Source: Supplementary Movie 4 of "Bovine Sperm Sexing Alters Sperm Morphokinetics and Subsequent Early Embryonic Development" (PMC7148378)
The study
The authors compare frozen-thawed semen from the same Holstein Friesian bulls before and after flow cytometric sex sorting (Hoechst 33342 DNA stain). They measure sperm movement, then fertilise abattoir-derived cow oocytes in vitro and follow the presumptive zygotes by time-lapse in culture.

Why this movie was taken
It is one example from the time-lapse series. One presumptive zygote, stripped of cumulus cells, sits in its own well (label: Well 3) in an EmbryoScope incubator at 38.8 °C, 6% CO2 and 6% O2. The supplement lists it as from sexed sperm; the order of figure panels and movies in the main text could instead imply conventional sperm, so the sperm type is not fully certain. Single panel, greyscale transmitted light, no fluorescent marker. The printed clock runs from 23.6 h to 142.6 h; the paper gives times as hours after insemination. No scale bar. The paper notes that dark bovine cytoplasm hides the pronuclei.

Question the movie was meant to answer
What, if anything, changes in this single oocyte or embryo during culture, and when?

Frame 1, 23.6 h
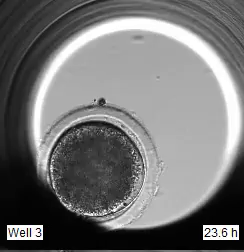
A single bovine egg, about a day after meeting sperm, is still one undivided cell, so it could be a zygote preparing for its first cleavage or an egg that was never fertilised. Its cytoplasm fills one smooth, round outline, with no furrow. The cell is dark because bovine ooplasm is packed with lipid droplets, which scatter light and would hide any pronuclei. The granular, brighter rim suggests that droplets and organelles are sparser in the cortex. The zona pellucida, a glycoprotein coat, surrounds the cell across a narrow perivitelline space; the bits on its outer face are probably leftover cumulus cells or debris. I cannot identify a polar body with confidence: the small dark speck at the cell's edge is too small to settle it.

In other bovine work, sperm entry triggers calcium oscillations that complete meiosis; two pronuclei form and replicate DNA, and the sperm-derived centrosome helps build the spindle. First cleavage usually follows at about 24–32 h, running on maternal stores until major genome activation at the 8–16-cell stage, then compaction and blastocyst formation. The series asks whether sorting, which exposes sperm to dye, laser and shear, alters that schedule. Here the test is whether this cell divides, stalls or degenerates.

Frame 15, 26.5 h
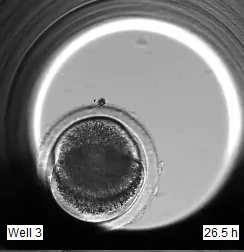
The egg has begun its first cleavage, so it was activated and has probably completed DNA replication and a first mitosis. It is still one round cell at 26.1 h, yet by 26.3 h it is already pinched on opposite sides, and by 26.5 h it shows two large, similar-looking lobes. The darkest cytoplasm lies between them, probably because the two blastomeres overlap and light crosses both lipid-filled cells. Whether the furrow has fully separated them cannot be seen.

In other animal zygotes, the anaphase spindle activates RhoA at the equator, and an actin–myosin ring then constricts within minutes. That fits a furrow that appears within about 0.2 h after hours of unchanged outline. The zona keeps its size, so the daughters share the original volume, and fluid-filled space opens where the cell has withdrawn from it.

A fertilised zygote is now much more likely than an unfertilised egg, although parthenogenetic activation can also cleave. Two near-equal lobes argue against fragmentation; nuclei remain unseen.

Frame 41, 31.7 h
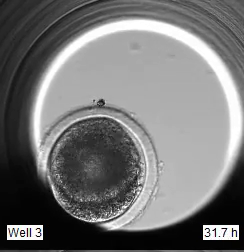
The embryo remains at the two-cell stage, and its blastomeres settle more closely together without visibly dividing again. At 27.3 h the curved edge of each blastomere could be traced across the other, which supports two separate cells and makes the earlier doubt about an incomplete furrow less likely. Their overlap then widened gradually, and the side notches became shallow from about 29.9 h. By 31.7 h the pair has an almost round outline, though one blastomere's lower border still arcs across its partner.

The cells are probably relaxing after mitotic rounding: in other mammalian embryos, falling cortical tension and cadherin adhesion let sister cells flatten together. Rotation or sliding within the zona, bringing one cell over the other, would look similar. Furrow regression and fusion cannot be excluded, but the persistent border argues against complete fusion. The paler centre is not clear enough to call a nucleus. About five hours without another division fits a bovine second cell cycle, usually roughly 8–10 h, rather than arrest.

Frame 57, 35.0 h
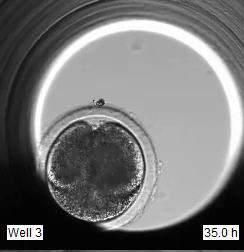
One of the two blastomeres has probably begun or completed its second cleavage, taking the embryo toward three cells. The pair kept an almost round outline until 34.3 h. By 35.0 h the cell that lay across its partner carries a sharp cleft opening into the perivitelline space, with a rounded, dark lobe on each side. Its border across the partner is now two arcs with a gap between them, as expected if the furrow runs through this cell. The partner looks undivided, though a furrow facing away could be hidden.

The roughly 8.5 h since first cleavage matches a normal bovine second cycle and argues against arrest or fusion of the pair. Sister blastomeres often divide out of step, so a transient three-cell stage is ordinary. The pale central patch faded before the cleft appeared; mitotic reorganisation of organelles or nucleus might explain that, but a change in cell overlap could too. Re-rounding or rotation alone would not readily explain the new cleft.

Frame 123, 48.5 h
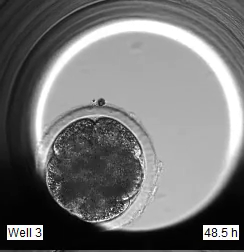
The embryo has moved through its second cleavage and into its third, so it is probably now at or near the eight-cell stage. The seemingly undivided partner changes abruptly between 35.2 and 35.4 h, becoming a smaller rounded lobe set off by deep notches. It had probably divided too, only about half an hour after its sister, leaving one daughter out of view in a roughly tetrahedral four-cell embryo. Three borders meet in a clear Y at 41.7 h. New notches then appear on one flank by 42.1 h and on the other by 42.9 h, and a narrow cleft follows by 43.4 h, splitting the outline into at least five lobes. Another flank cleft opens at about 45 h, from a late division or from settling.

The three rounds begin about 8.5 and 7 h apart, close to the second and third bovine cycles of 9.1 and 8.1 h in other time-lapse work (PMC3348877). The zona's size is unchanged, so cells divide without overall growth. The lobes then persist to 48.5 h with no clear further division. In other bovine embryos the next cycle often lengthens as major genome activation begins, but that cannot be seen here. Overlap hides the exact count and any fragments, and the still-notched outline shows that compaction has not occurred.

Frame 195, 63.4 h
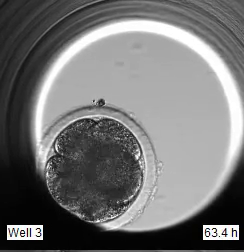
The embryo has entered a long pause, with no clear new cleavage for about 19 h since the third round finished by 44.0 h. From 48.5 to 63.4 h the same large lobes persist. Only their contacts shift: the notch between two neighbours on one flank becomes a sharper cleft, while the cleft on the opposite lower side flattens, so the blastomeres are probably settling against one another within the zona.

This interval is already more than twice the 7–9 h between earlier rounds. In other bovine embryos, a long fourth cycle at about the eight-cell stage coincides with major genome activation, as maternal RNAs and proteins run down and embryonic transcripts take over. A normal pause is therefore plausible, but the embryo would look much the same if it had arrested because that handover failed. Intact, granular lobes without obvious fragmentation argue against overt degeneration, but do not prove viability. Persistent notches show no compaction; only another division would distinguish delay from arrest.

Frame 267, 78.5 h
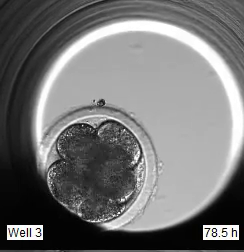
The embryo is still paused: about 34 h after the third round of cleavage, its blastomeres round up and loosen from one another instead of dividing. The same five or so large lobes can be followed throughout. From about 66 h the notches between them deepen, and by 78.5 h the upper pair bulge as separate domes, with wider perivitelline space around them. This reverses the settling described at 63.4 h and is the opposite of compaction.

Weaker cadherin adhesion or higher cortical tension could shrink the contacts; slight volume loss or slow rotation could contribute. Mitotic rounding usually takes well under an hour, so this smooth drift over some 12 h is probably not synchronous entry into division.

The length of the pause does not point to arrest. In bovine embryos that later became blastocysts, a fourth-cycle lag phase lasted 41.5 ± 5.9 h and ended at 83.0 ± 7.8 h (PMC3348877), so this embryo is still within that range. Arrest remains possible until a cell divides. Fine grains beside the cells could be shed fragments, though the lobes look intact. Only about five lobes are traceable, so the cell count is uncertain.

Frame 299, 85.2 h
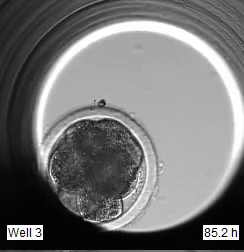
The embryo breaks its long pause: one blastomere probably divides, and within two hours the whole cluster rearranges. At 82.9 h the larger upper dome is still a single lobe. By 83.1 h a notch cuts it into two lobes of similar height, one bulging over the flank, and by 83.5 h the pair has flattened into a smoother contour. A change this fast, with flattening afterwards, fits cytokinesis better than the slow drift before it, though nuclei are unseen and a cell sliding into view remains possible.

By 85.2 h the upper cleft is shallow and the flank notch has filled in, as expected when smaller daughters repack. The lowest cell is left partly outside; one side was already exposed from about 80 h, and withdrawal of its neighbours now exposes the other. The pale patch beside it could be fluid or a bleb. This brief smoothing does not establish compaction.

The pause therefore lasted roughly 38 h. In other bovine embryos the lag phase ended at about 83 h, marked by new cleavages and intensive movement of the cell mass (PMC3348877). All 100 embryos that reached blastocyst in another study had shown such a pause (PMC10036495). Complete arrest is now unlikely, and resumed cleavage makes successful genome activation more likely, without reporting it.

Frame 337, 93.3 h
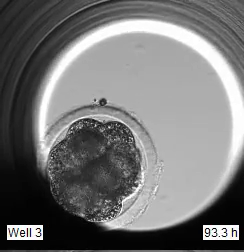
The embryo draws its stray lower cell back into the cluster, but its blastomeres separate into distinct lobes again, so this is rearrangement without compaction. From 86.5 to 90.5 h granular cytoplasm fills the pale patch beside the lower cell. Either that cell spread along the zona and a neighbour slid into a fluid-filled space, or a bleb was reabsorbed.

Meanwhile the upper cleft, faint at 87.9 h, is sharp by 89.3 h and persists to 93.3 h. Another fourth-round division could make such a furrow, but two domes already met there at 78.5 h, so renewed rounding of existing cells is at least as likely. Other notches deepen around 89.3 h and partly soften, as expected if cortical tension and adhesion keep shifting.

The smoothing at 85.2 h was therefore temporary. The cells remain motile and intact. Overlap hides their number, so few large lobes in outline do not show delay: other bovine embryos that became blastocysts left the lag phase at about 83 h and reached the morula only at about 101 h (PMC3348877). This embryo's restless movement fits that post-lag stage, though it does not report transcription.

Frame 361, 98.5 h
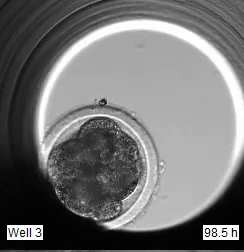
The embryo goes through another abrupt rearrangement, probably including a division: between 94.0 and 94.4 h one upper blastomere shifts over the flank and a sharp, bright cleft opens between it and the cell below. The cleft is clearest at 94.6–94.9 h and fades by about 96 h. A change within two or three views fits cytokinesis or a cell snapping into a new position better than slow loosening, but no single furrow can be followed from start to finish.

Afterwards the embryo exchanges contacts more gradually. The two upper blastomeres close the cleft between them by 95.1 h as their border shows inside the cluster, and after 95.9 h the second one flattens into a smoother flank. A fluid-filled notch opens on the dome's far side and persists to 98.5 h. This suggests local shifts in cortical tension and adhesion. The cytoplasm looks more finely patched at 98.5 h, which smaller cells could cause, but a focus change could alter that texture too.

Compaction should draw cells together on all sides, whereas this embryo seals one contact as another opens, and the lower notch persists. An actively reshaping, uncompacted cluster is ordinary for a bovine embryo at this age.

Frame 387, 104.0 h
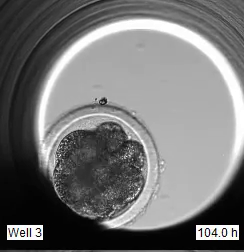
The embryo now looks like one starting to compact: most blastomeres merge into a smoother mass while a few small cells bulge from its upper side. From 100.3 to 101.2 h the outline is scalloped by several lobes. The broad upper dome then narrows, and by 103.1 h two small rounded lobes stand in its place. It may have divided, although rotation could have exposed smaller cells already there. Meanwhile the long-standing lower notch closes and the opposite flank smooths and draws away from the zona, widening the perivitelline space.

In other mammalian embryos, E-cadherin adhesion and cortical actomyosin tension drive compaction, and poorly adhesive or abnormal cells can be left outside. Bovine embryos that became blastocysts reached the morula at about 101 ± 8 h in other time-lapse work (PMC3348877), so the timing fits, but smoothing has reversed here before, so it must persist to count.

Lobes this small suggest that further divisions have occurred, some hidden within the mass; nuclei and transcription remain unseen.

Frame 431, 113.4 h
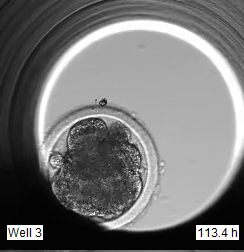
The embryo fails the persistence test for compaction: the merged mass breaks back into lobes while small pieces bleb and separate at its edge. By 105.5 h the uppermost small lobe has merged with the mass, but its neighbour does not; it flattens and turns pale against the flank. There a translucent bleb balloons at 108.0–108.7 h and is gone by 108.9 h, leaving a pale, granular lobe outside the mass. Beside it a broad dome forms, narrows, and is notched again by 113.4 h, while the opposite flank becomes scalloped.

On that flank a second granular piece appears from about 108 h, rounds into a sphere roughly one-eighth of the embryo's width, and stands clear by 113.4 h. It is far smaller and paler than the main lobes, so it is probably a cytoplasmic fragment or large bleb, though a tiny excluded cell or a polar body moved into view is possible.

The brief clear bleb suggests that membrane detached locally from its cortex under pressure. Such blebbing can accompany division, weak attachment to neighbours or early death of a small cell. Shedding is not death of the embryo: bovine morulae can exclude material. Continual reshaping of the main mass suggests working actomyosin without stable adhesion, perhaps with unseen divisions; no cavity is visible.

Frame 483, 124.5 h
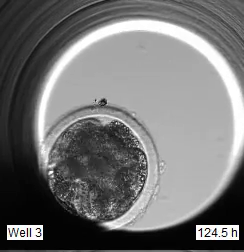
The embryo spreads from a lobed cluster into an almost smooth, round mass that nearly fills the zona. Until 117.0 h it is still reshaping: the pale lobe outside the mass is abruptly replaced, between 116.8 and 117.0 h, by two small, sharply outlined lobes beside the broad dome. From 118.9 h the flank notches flatten and paler granular material extends into the space around the small sphere. At about 120–122 h a thin crescent of cytoplasm lies along the zona below it, as expected of an outer cell flattening over its neighbours, and a small clear bleb comes and goes between the upper domes. By 124.5 h only a shallow upper notch remains. The sphere becomes indistinct, leaving a bright spot against the zona; it was probably squeezed or covered rather than proven reabsorbed.

Stronger adhesion and cell flattening, as in a compacting morula, could erase the borders. Tightening alone should not fill the zona, so the cells may also be spreading thinner or taking up fluid. The new pale patches would fit early cavities formed by ion pumping and osmosis, but none is a defined blastocoel. Swelling of degenerating cells could look similar, though the outline stays sharp. Smoothing has reversed before and must persist.

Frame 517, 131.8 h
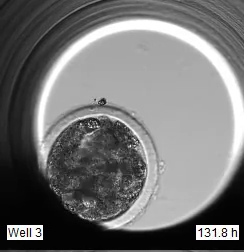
The embryo largely holds its smooth, rounded form for another 7 h, longer than the smoothing around 104 h lasted, so late compaction into a morula becomes more plausible. Its cells still shift: from about 127.3 to 129.8 h a rounded, cell-like contour roughly two-fifths of the embryo's width shows beneath the upper surface. If it is one cell, it is smaller than an eight-cell blastomere should be, which fits later divisions. The upper notch closes by 126.8 h, reopens by 129.4 h and widens at 130.5 h, then by 131.8 h a small granular lobe occupies that region. This could be a small surface cell, perhaps from an unseen division, or a fragment excluded from the mass. A shallow gap also opens along the nearby flank.

Local opening without a return to large separate lobes suggests that adhesion now holds most cells together while actomyosin tension still reshapes the edge. Close packing against the zona could also hide borders, so compaction is not proven. The pale streak running inward at 131.8 h is probably a cell border or fluid-filled cleft; no blastocoel is defined. Continued remodelling argues against passive swelling of a dead embryo.

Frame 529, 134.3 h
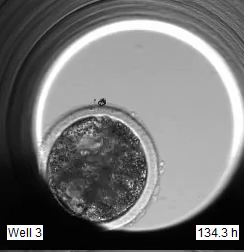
The embryo closes its surface gaps while pale pockets grow inside it, so it may be starting to form a blastocoel. The streak seen at 131.8 h is gone by 132.2 h, and the small granular lobe merges into a broader granular surface region. The flank gap is widest around 132.6 h, then fills, and by 134.3 h the upper notch has almost closed and the outline is smooth against the zona. From 133.5 h a narrow pale slit beneath the upper surface enlarges steadily into an oval patch, while a second patch spreads near the lower flank.

In other mammalian embryos, outer cells seal with tight junctions and pump sodium inward, and water follows; in the mouse, many small fluid pockets between cells then coarsen into one cavity (PMC8445475). Separate pockets fit that process, as does the age, since other bovine embryos became blastocysts at 144 ± 14 h (PMC3348877). Vacuoles or lipid-poor cells could also look pale, and earlier pale patches vanished. The embryo has not swelled and the zona has not visibly expanded or thinned, so persistence, merging and swelling are the next test.

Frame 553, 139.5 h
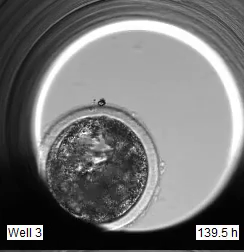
The embryo loses its first pale pockets, then reseals, opens a larger pale area and swells, the first time a pocket comes with a real gain in size. From 135.2 to 137.0 h the upper notch reopens, another forms on the flank, and the oval pocket shrinks into granular cytoplasm while the lower patch breaks up. At 137.8 h a thin slit appears inside. The notches become shallow, and by 139.5 h the slit has given way to a broad, angular pale area with bright clefts below it. Over those last two hours the surface moves outward by roughly 3% of the embryo's radius, pressing into the zona on opposite sides.

Pale area and swelling rising together are what fluid pumping behind sealed outer cells should produce, so an early blastocoel is now likely. Cell rotation or widening clefts could make pale areas, but would not by themselves enlarge the whole outline. The first pockets may have emptied through a leak: in other mammalian embryos, young cavities often collapse and refill. A transient gap between cells remains possible for those. The cavity still has no smooth wall or distinct inner cell mass, and any thinning of the zona is slight.

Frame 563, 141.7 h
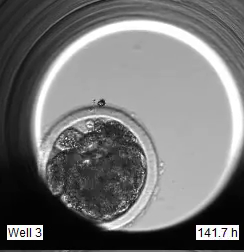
The embryo fills its internal cavity until it stretches the zona, then collapses within minutes, strong evidence that it had formed an early blastocoel. By 140.0–140.2 h the angular pale area becomes a smooth-edged pocket with a fainter one beside it, the rounded shape expected of fluid under pressure. Swelling peaks then: the embryo's surface lies about 4% of its radius farther out than before 137.8 h, and the zona's outer border has moved out on opposite sides by 1–2%. At 140.7–141.1 h the pocket divides into scattered pale compartments, but their total area stays high and the outline still fills the zona, so most of the fluid is probably still inside.

Between 141.1 and 141.5 h the pale area shrinks several-fold, the surface pulls inward and the zona relaxes. By 141.7 h a fluid-filled space lies under the zona and a notch marks the lower flank. Such quick shrinkage suggests that fluid escaped through a breach between outer cells, perhaps with actomyosin contraction. Spontaneous collapse during expansion, usually followed by re-expansion, is common in human blastocysts (PMC10546075).

The granular lobe and tiny vesicle now exposed are probably an excluded cell or fragment and a bleb. Degenerative shrinkage remains possible; re-expansion would argue against it.

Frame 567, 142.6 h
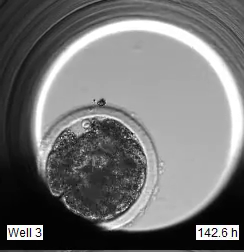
The embryo partly recovers from its collapse, as the granular lobe at its upper edge is drawn back into the main mass, but it does not rebuild an internal pocket. The lobe still has a clear border at 141.7 h. That border fades from 142.2 h, and by 142.6 h the lobe is continuous with its neighbours, leaving a smaller fluid-filled notch. It is therefore more likely an attached surface cell than the excluded cell or fragment I suggested. The tiny vesicle and the lower-flank notch persist.

Within an hour, adhesion and cell spreading could close the gap without fluid uptake, and the outline stays at its collapsed size, so the re-expansion test is not yet met. Continued reshaping argues against terminal shrinkage, but the paler granular centre is not a defined blastocoel.

The movie thus ends with a probable early blastocyst caught just after a collapse. Other bovine embryos reached the blastocyst at 144 ± 14 h (PMC3348877), so cavitation here is about on time, but stopping now leaves re-expansion and quality open, and one embryo cannot show an effect of sorting.

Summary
An early bovine embryo divides its egg cytoplasm inside a fixed zona pellucida, at first using maternal stores, then depends on its own genome to compact and pump fluid into a blastocoel. This egg stayed one cell until 26.1 h and was furrowing into two near-equal blastomeres by 26.3 h, so it had been activated, probably by fertilisation. A second round ran from about 34.8 to 35.4 h and a third mainly between 42 and 43.5 h, although overlap hid the exact cell count. A pause of roughly 38 h followed, matching the lag phase of 41.5 ± 5.9 h, ending at about 83 h, in other bovine embryos that became blastocysts (PMC3348877). One blastomere probably divided at 83.1 h, and the cluster then kept rearranging, abruptly at about 94.4 h, through changing adhesion and tension and probably more divisions. The embryo spread into a smoother mass from 118.9 to 124.5 h. Pale internal pockets came and went from 133.5 h. From 137.8 to 140.2 h a larger one formed while the embryo swelled by about 4% in radius and slightly stretched the zona. It collapsed between 141.1 and 141.7 h and only partly recovered its shape by 142.6 h.

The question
The movie answers this largely. One cell at 23.6 h cleaves by 26.3 h and is many-lobed by 48.5 h. The cell does not remain an undivided egg or show obvious terminal degeneration. Later, the 98.5 h frame shows an uncompacted, lobed embryo, and the 131.8 h frame a smoother, finely patched mass that fits late compaction. The 139.5 h frame shows a pale cavity under a swelling surface, so an early blastocyst probably formed by about 140 h, in line with the supplement's description of this embryo as developing to a blastocyst. At 142.6 h it is collapsed, with no defined blastocoel, inner cell mass or thinned zona, so an expanded blastocyst is not shown. The series' conventional-sperm example has a large cavity that persists and expands by about 145–149 h. With one embryo of each kind and some doubt about sperm type, sorting cannot be assessed.

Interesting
First, the pause ended suddenly at about 83 h with a probable division, and the embryo smoothed around 85 and 104 h but relapsed into lobes each time, before smoothing for longer after 124.5 h. Adhesion may have been unstable until embryonic gene products accumulated. I am confident of the shape changes, not the cause. Live membrane and myosin imaging, with E-cadherin or transcription inhibition, would test it.

Second, cavity and size rose together from 137.8 h and fell together after 141.1 h. I am fairly confident that this last cavity was fluid-filled and leaked, less so about the pockets at 133.5–137 h. Fluorescent dextran in the medium, optical sectioning, and ouabain to block the sodium pump could test this.

Third, small pieces blebbed and separated at the edge from about 108 h; a sphere stood clear at 113.4 h, and a tiny vesicle remains at 142.6 h. Whether sphere and vesicle are the same object is unknown. They could be blebs, fragments or excluded cells, perhaps carrying missegregated chromosomes; that last idea is speculative. DNA and membrane staining, then single-cell sequencing of any nucleated material, would test it.

